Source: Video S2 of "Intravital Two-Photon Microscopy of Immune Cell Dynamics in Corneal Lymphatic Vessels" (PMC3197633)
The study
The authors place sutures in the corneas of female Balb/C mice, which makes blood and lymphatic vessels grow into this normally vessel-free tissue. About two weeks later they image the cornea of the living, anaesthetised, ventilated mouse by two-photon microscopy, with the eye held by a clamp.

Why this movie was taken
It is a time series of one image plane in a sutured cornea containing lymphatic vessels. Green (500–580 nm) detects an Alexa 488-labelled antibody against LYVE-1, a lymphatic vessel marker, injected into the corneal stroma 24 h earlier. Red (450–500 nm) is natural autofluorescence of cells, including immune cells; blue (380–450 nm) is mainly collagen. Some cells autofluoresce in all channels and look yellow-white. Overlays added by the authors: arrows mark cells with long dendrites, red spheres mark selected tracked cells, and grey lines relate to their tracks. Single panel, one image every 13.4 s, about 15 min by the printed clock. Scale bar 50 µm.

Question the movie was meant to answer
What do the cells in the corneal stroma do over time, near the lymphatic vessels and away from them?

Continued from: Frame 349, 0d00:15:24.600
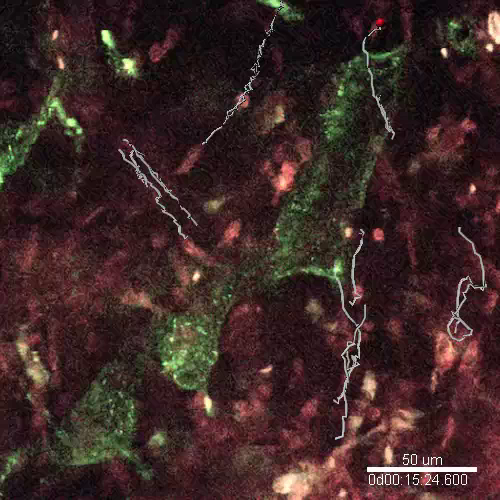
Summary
In this inflamed cornea, LYVE-1-positive lymphatics run through a stroma holding two cell behaviours. Branched cells, probably antigen-presenting cells, keep their bodies in place throughout while some short processes change, for example in the vessel's bend from 0:00 to 5:21; some dimmer ones also carry very thin, long processes where the authors' arrows point. Small autofluorescent cells, probably leukocytes, crawl at roughly 7–17 µm/min while moving, pause and set off again. By 5:08, three had filed along one path between the lymphatics; others shuttled in both directions along a parallel bundle. Two climbed the trunk in turn and passed beyond its upper end. Another lingered below the notch, ran toward the vessel's lower corner from about 11:50 to 13:24, then slowed. Cells entered the bend within five minutes, and four or five lay there by 12:57–13:37. Matrix probably guides the routes, with local cues and intrinsic switching shaping the pauses. Depth shifts, strongest from 14:31, explain most changes in LYVE-1 pattern, so the vessels showed no demonstrable remodelling. Later returns to 0:00 are replays of this one recording.

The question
The movie answers partly. It clearly shows motile small cells beside anchored branched cells: compare the arrowed 0:00 frame with the tracked 15:24 frames. Cells crawl and pause both near vessels and farther from them: the trunk climber stalls at 9:49, the distant wanderer loops until 5:48, and the pair between the lymphatics stays nearly still until 14:31. The final tracks show shared routes but no general convergence on a vessel. In mouse ear skin, dendritic cells are reported to turn directional within about 90 µm of a lymphatic capillary [PMC6426755]; the tracked cells here lie within roughly 60 µm, so most do not behave that way. Some cells approach the wall or gather beside it, yet none demonstrably enters. One plane, drifting depth, unidentified cell types, few selected tracks and no truly distant cells prevent a firm comparison by distance or any count of traffic into lymphatics.

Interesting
1. Tracked cells reuse narrow paths; the file's path and the parallel bundle lie about 60° apart, and bundle cells travel both ways, even sliding past one another. Collagen lamellae may set the axis without setting direction. Confidence is moderate. Three-dimensional imaging of collagen by second-harmonic generation with tracked cells, before and after disrupting fibre alignment, would test this.

2. Small cells accumulate in the lymphatic's bend by 12:57–13:37 in a plane comparable with 9:36. The endothelium may offer a local adhesive or chemokine niche. Accumulation is moderately certain, its cause uncertain. Volume imaging with leukocyte reporters and blocking CCL21–CCR7 or ICAM-1 would distinguish these causes.

3. The thin LYVE-1-positive process at the lower bulge is continuous with the wall at 0:00, but from about 3 minutes its upper part is a pale body that keeps its place to 15:24, with small cells beside it from about 9:36. It may be a sprout overlain by a cell, or a LYVE-1-positive macrophage adjoining the wall. Confidence is low. Z-stacks with Prox1 and macrophage reporters, followed for hours, would decide.

